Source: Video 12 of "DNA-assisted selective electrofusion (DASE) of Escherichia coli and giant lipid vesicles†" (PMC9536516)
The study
The authors strip E. coli (strain HST08) of outer membrane and cell wall and grow them with penicillin G into giant spheroplasts (GSs). They mix these with synthetic giant vesicles (GVs) made of DOPC lipid and test ways of fusing the two. In Z-DASE, GSs and GVs carry complementary cholesterol-anchored DNA "Zippers" and are incubated together, then given an electric DC pulse without a preceding AC field.

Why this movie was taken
It is a test of cargo delivery. GVs are loaded with YOYO-1 (green), a dye that becomes much brighter when bound to double-stranded DNA. GV membranes are labelled with ATTO390-DPPE (blue) and GS membranes with FM4-64 (red); the nucleoid has no separate stain. Single panel, spinning-disk confocal, 60x objective, about 113 µm across. Frames are about 0.34 s apart, from 0 to 6.12 s; the pulse (50 µs, 600 V/mm) falls between 0 and 0.34 s. Scale bar 10 µm.

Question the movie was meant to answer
Does the YOYO-1 signal change after the pulse, and if so where and when?

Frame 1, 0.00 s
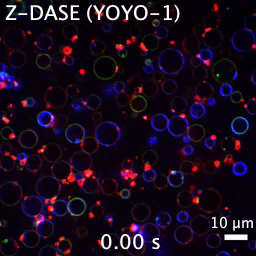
The system pairs living-cell remnants with synthetic containers. Each giant spheroplast is an E. coli cell without outer membrane or wall, so only its inner membrane encloses the cytoplasm and chromosome; penicillin G blocks wall rebuilding while the cell grows. The DOPC vesicles hold YOYO-1, which is nearly dark until it intercalates into double-stranded DNA. Complementary Zippers should pull the two bilayers close, but hydration repulsion still keeps intact membranes from merging. The coming pulse should charge and porate them, letting dye reach the nucleoid either through a fused neck or by leaking out of one pore and in through another, and YOYO-1 brightness alone cannot separate these routes.

Before the pulse, the compartments look intact and the DNA largely unstained: most lumens are dark, and compact FM4-64-rich bodies, probably spheroplasts or their membrane clusters, sit against vesicles with ATTO390 rims. That contact fits Zipper docking but does not prove it. Many thin rims carry weak FM4-64, perhaps because this dye exchanges between membranes, so identity is uncertain for some. YOYO-1 already outlines several vesicles and marks a few small spots, probably dye bound to membrane or Zipper duplexes, or stray DNA. This is the baseline against which nucleoid staining must be judged.

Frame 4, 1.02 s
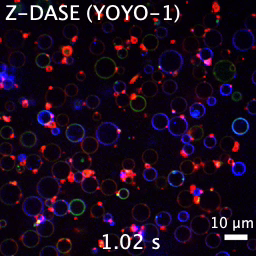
The system shows no electrical response yet: the spheroplast chromosomes have not lit up, overall YOYO-1 signal is unchanged since 0 s, and docked vesicles stay round, dark inside and separate. If the pulse was delivered at its stated time, that is unexpected. The field should charge these membranes within microseconds, ideally to about 4-5 V across a 10 µm vesicle but only about 1 V across a 2 µm spheroplast, so vesicles at least should be porated and strained. Pores in fluid DOPC usually reseal within tens of milliseconds (PMC6544639) and could be missed between frames, but a field this strong would probably also leave dye or shape changes. The clock may not start at the pulse.

YOYO-1 does appear at a few contacts: one spheroplast-like body on a large ATTO390-rimmed vesicle now carries YOYO-1 and ATTO390 signal along with FM4-64, and persists. Overlapping membranes or bound Zipper DNA could explain it. A slight focus change after the first frame also reveals new rims and enclosed vesicles, so isolated new spots are weak evidence. Some FM4-64 bodies now resolve as small rings, supporting their identity as spheroplasts.

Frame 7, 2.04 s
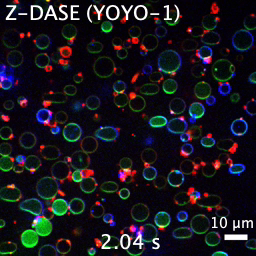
Between 1.70 and 2.04 s the field evidently strikes. Vesicle membranes light up with YOYO-1 almost everywhere, chiefly at one pole. Clearly resolved round vesicles nearly triple their median rim signal, and almost all are brightest on the same side. Many slacker vesicles lengthen at right angles to that pole, and a large one buckles. One porated pole per vesicle suits a field along the cap axis, which is also how chains align under AC in the study's NSE movies. The vesicles are then probably flattened across the field, as known when the inside conducts less than the outside (PMC6544639). The NSE movies respond in this same interval.

YOYO-1 also fills lumens evenly but by graded amounts: about half of the clear round vesicles rise distinctly, and two touching ones become brightest. In the study's NSE (YOYO-1) movie rims hardly brighten, so here dye probably meets Zipper DNA through the porated pole. Lumen signal could be Zipper DNA driven inward or nucleic acid from spheroplasts. Beside the brightest vesicle, an FM4-64 ring collapses into an arc along that vesicle's rim, the best candidate for fusion, although no neck is resolved.

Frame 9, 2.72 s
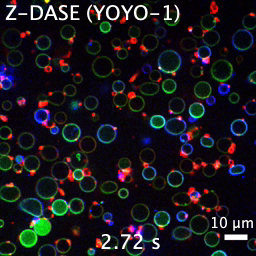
The vesicles are relaxing after the electrical stress, which fits a brief pulse just before 2.04 s. One stretched vesicle is nearly spherical by 2.38 s and others follow by 2.72 s, while a few stay oval. In other giant-vesicle work, pores reseal within tens of milliseconds (PMC6544639), so slow rounding probably reflects excess area. The YOYO-1 caps begin to spread around the rims, probably as stained, lipid-anchored DNA diffuses in fluid DOPC.

One large spheroplast-like FM4-64 ring opens into an arc by 2.38 s and shrinks to a scrap, probably by rupture, although it could have tilted out of focus. No YOYO-1 burst appears there, so any released DNA met little free dye. Elsewhere an FM4-64 body touching a small ATTO390-rimmed vesicle, whose lumen had just filled, loses about 40% of its signal by 2.38 s. Spheroplast membrane or contents may have been lost at that contact.

Inside one dim vesicle, a faint YOYO-1 spot grows into a bright, knotted structure. It may be compact DNA, though an internal object moving into focus could look similar. Of the two brightest lumens, the one with the FM4-64 arc rises by about a quarter and its neighbour falls by nearly a fifth. Total YOYO-1 signal holds, which argues against general bleaching.

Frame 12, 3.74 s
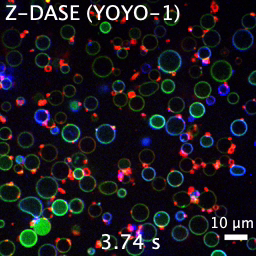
The membranes have largely recovered, and YOYO-1 is settling onto them. The polar caps keep evening out around the vesicles, over roughly a second, the pace expected of lipid-anchored molecules in a fluid bilayer. The vesicles left oval continue toward round, while the large buckled vesicle folds inward again into a bean shape. Low tension and excess area probably let it keep bending after the field has gone.

The two brightest vesicles stay sharply bounded although they touch, but they behave differently: the one with the FM4-64 arc stays bright and even, while its neighbour loses about a sixth of its lumen signal over this second and now shows a rim brighter than its interior. No lumen has visibly opened between them. Total YOYO-1 signal is steady, so bleaching alone cannot explain the loss; dye moving to membrane-bound DNA or leaking out could. Most FM4-64-rich spheroplasts remain docked without nucleoid staining.

The knotted YOYO-1 structure fades to a faint haze by 3.74 s without an obvious rise across its host lumen. Drift out of focus is likelier than complete unravelling, and compact DNA is now less certain. By contrast, YOYO-1 spots on a vesicle rim next to a spheroplast cluster persist, perhaps marking membrane-bound DNA.

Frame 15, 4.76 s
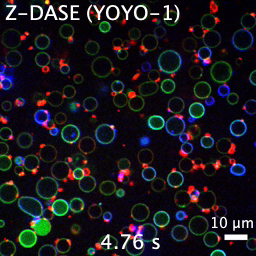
The vesicles keep relaxing toward spheres, while YOYO-1 delivery to the spheroplasts still does not appear. Some holdouts round up gradually over this second, including an oval vesicle with little ATTO390 signal; the elongated ATTO390-rich one beside a spheroplast chain changes only slightly. The large bean-shaped vesicle reopens into an egg shape, so its deeper folding was a reversible bend, as expected of a slack membrane with spare area, and not progress toward division or fusion.

The brightest vesicle holds its YOYO-1 signal steady. Its touching neighbour and other lit lumens stay dimmer than their rims or fade further, with no halo outside. Total YOYO-1 signal does not fall, so redistribution onto membrane-bound DNA fits better than bleaching; slow leakage remains possible, because free YOYO-1 is nearly dark. The polar caps are nearly gone.

The knotted structure partly returns around 4.08 s and then fades again, which supports movement through focus. YOYO-1 spots persist on the rim beside the spheroplast cluster, shifting slightly, but docked spheroplasts still show no clear nucleoid staining.

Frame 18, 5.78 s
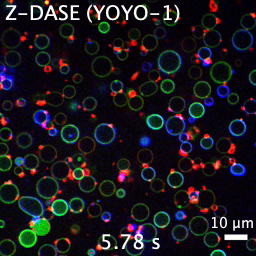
The system has nearly settled, and YOYO-1 stays partitioned among vesicles instead of spreading through the spheroplasts. One brightly lit vesicle keeps rounding up, while the egg-shaped vesicle and an ATTO390-rich oval barely change, so tension restores some membranes but excess area probably keeps others slack. The two brightest touching lumens still hold even, separate signal.

The remaining activity is local. Beside the spheroplast cluster, YOYO-1 spots on a vesicle's rim become clearer and slide about 1.5 µm along it while the vesicle itself hardly moves. That fits stained DNA loosely bound to fluid DOPC, or lying just inside it, but its source is unresolved.

The formerly knotted structure reappears as a compact spot inside its host vesicle and lasts for several frames. Its repeated return fits an object wandering through focus. The absence of obvious FM4-64 or ATTO390 signal makes condensed DNA somewhat more plausible again, though a small internal vesicle remains possible. Most docked spheroplasts still lack nucleoid staining.

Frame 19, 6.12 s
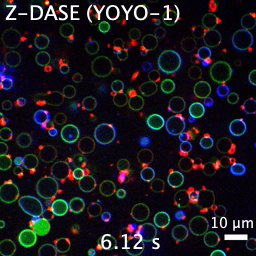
The system is at a near-standstill: over this last third of a second no vesicle visibly fuses, bursts or newly fills with YOYO-1. The two brightest touching vesicles stay separate and unequal, consistent with resealed membranes and no open passage between them. The egg-shaped vesicle and the ATTO390-rich oval stay slack.

The compact YOYO-1 body remains inside its host vesicle. Beside the spheroplast cluster, the rim spots shift again by about a micrometre, and a small YOYO-1 spot, barely visible just before, now stands out well inside the same vesicle's lumen. That makes stained particles within this vesicle, possibly DNA fragments, likelier than deposits only on its outside.

Overall, YOYO-1 rose abruptly near 2 s, on nearly all vesicle rims and, by graded amounts, inside about half of the clear ones; most docked spheroplasts never showed nucleoid staining. Zipper DNA meeting dye through a porated pole probably explains most of the rim signal. Nucleic acid from spheroplasts could account for the brightest lumens, where FM4-64 also moved onto a vesicle, but no fusion neck was resolved. Shape, polar staining and the NSE movies all place the effective pulse between 1.70 and 2.04 s, not at the stated 0-0.34 s.

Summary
Giant spheroplasts keep their cytoplasm and chromosome behind only the inner membrane. DNA Zippers should hold them against DOPC vesicles carrying YOYO-1, which brightens on double-stranded DNA. A strong pulse should porate both membranes, letting nucleic acid and dye meet by fusion or by leakage through pores.

At 0 s most lumens were dark and FM4-64-rich bodies sat against many vesicles. Little changed until 1.70 s. By 2.04 s almost every clear vesicle had brightened with YOYO-1 on its rim, strongest at one shared pole; many slack vesicles had lengthened at right angles to that pole, and about half of the clear lumens had distinctly risen. Over the next seconds most vesicles rounded up, the polar caps spread evenly, and many lumens dimmed while total YOYO-1 signal held. One large spheroplast-like ring opened and shrank, probably by rupture. Another FM4-64 ring collapsed into an arc along the brightest vesicle. That vesicle stayed bright to 6.12 s while its touching neighbour lost about 40% of its lumen signal. Most docked spheroplasts never showed nucleoid staining, and no fusion neck was resolved.

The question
Answered for whether, when and where; not for the cause. YOYO-1 signal rises abruptly between 1.70 and 2.04 s, on nearly all vesicle rims and by graded amounts in lumens, seldom in spheroplasts. Comparing 1.70 with 2.04 s shows it; 3.74 to 6.12 s show the signal settling. The simplest reading of the rims is dye meeting Zipper DNA through one porated pole, since rims hardly brighten in the NSE (YOYO-1) movie. A general rise is therefore not proof of delivery. Lumen signal means DNA and dye met inside vesicles, whether Zipper DNA or spheroplast nucleic acid; fusion is plausible for the brightest vesicle but unproven. The stated pulse at 0-0.34 s does not fit: vesicle shape and staining, and the NSE movies, all change between 1.70 and 2.04 s.

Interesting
1. YOYO-1 appears as a cap on one shared side of almost every vesicle at 2.04 s and evens out over a few seconds. The vesicles were probably porated and stained at one electrode-facing pole, and the caps then spread by diffusion of lipid-anchored DNA. High confidence in the caps, moderate in the cause; reversing the pulse polarity should move them, and omitting Zippers should remove them.

2. In many vesicles, including the brightest one's neighbour, lumen signal falls while the rim stays bright (2.04 to 6.12 s) and total signal holds. Redistribution onto membrane-bound DNA fits better than bleaching; leakage is not excluded. The shift is certain, its cause is not; vesicles with Zippers but no spheroplasts would test it.

3. The brightest vesicle gains an FM4-64 arc as a touching ring collapses (1.70 to 2.04 s). Fusion there would let nucleic acid in; in the NSE (YOYO-1) movie one pair does show an evenly filled lumen surrounded by FM4-64 membrane. Moderate confidence; faster imaging, or DNase outside the vesicles, would separate fusion from leakage.

4. A compact YOYO-1 body reappears inside one vesicle, and spots slide along another's rim and appear inside its lumen (about 4 to 6.12 s). These could be condensed chromosome or DNA fragments. Low to moderate confidence; track them in z-stacks with a fluorescently tagged nucleoid protein such as HU.

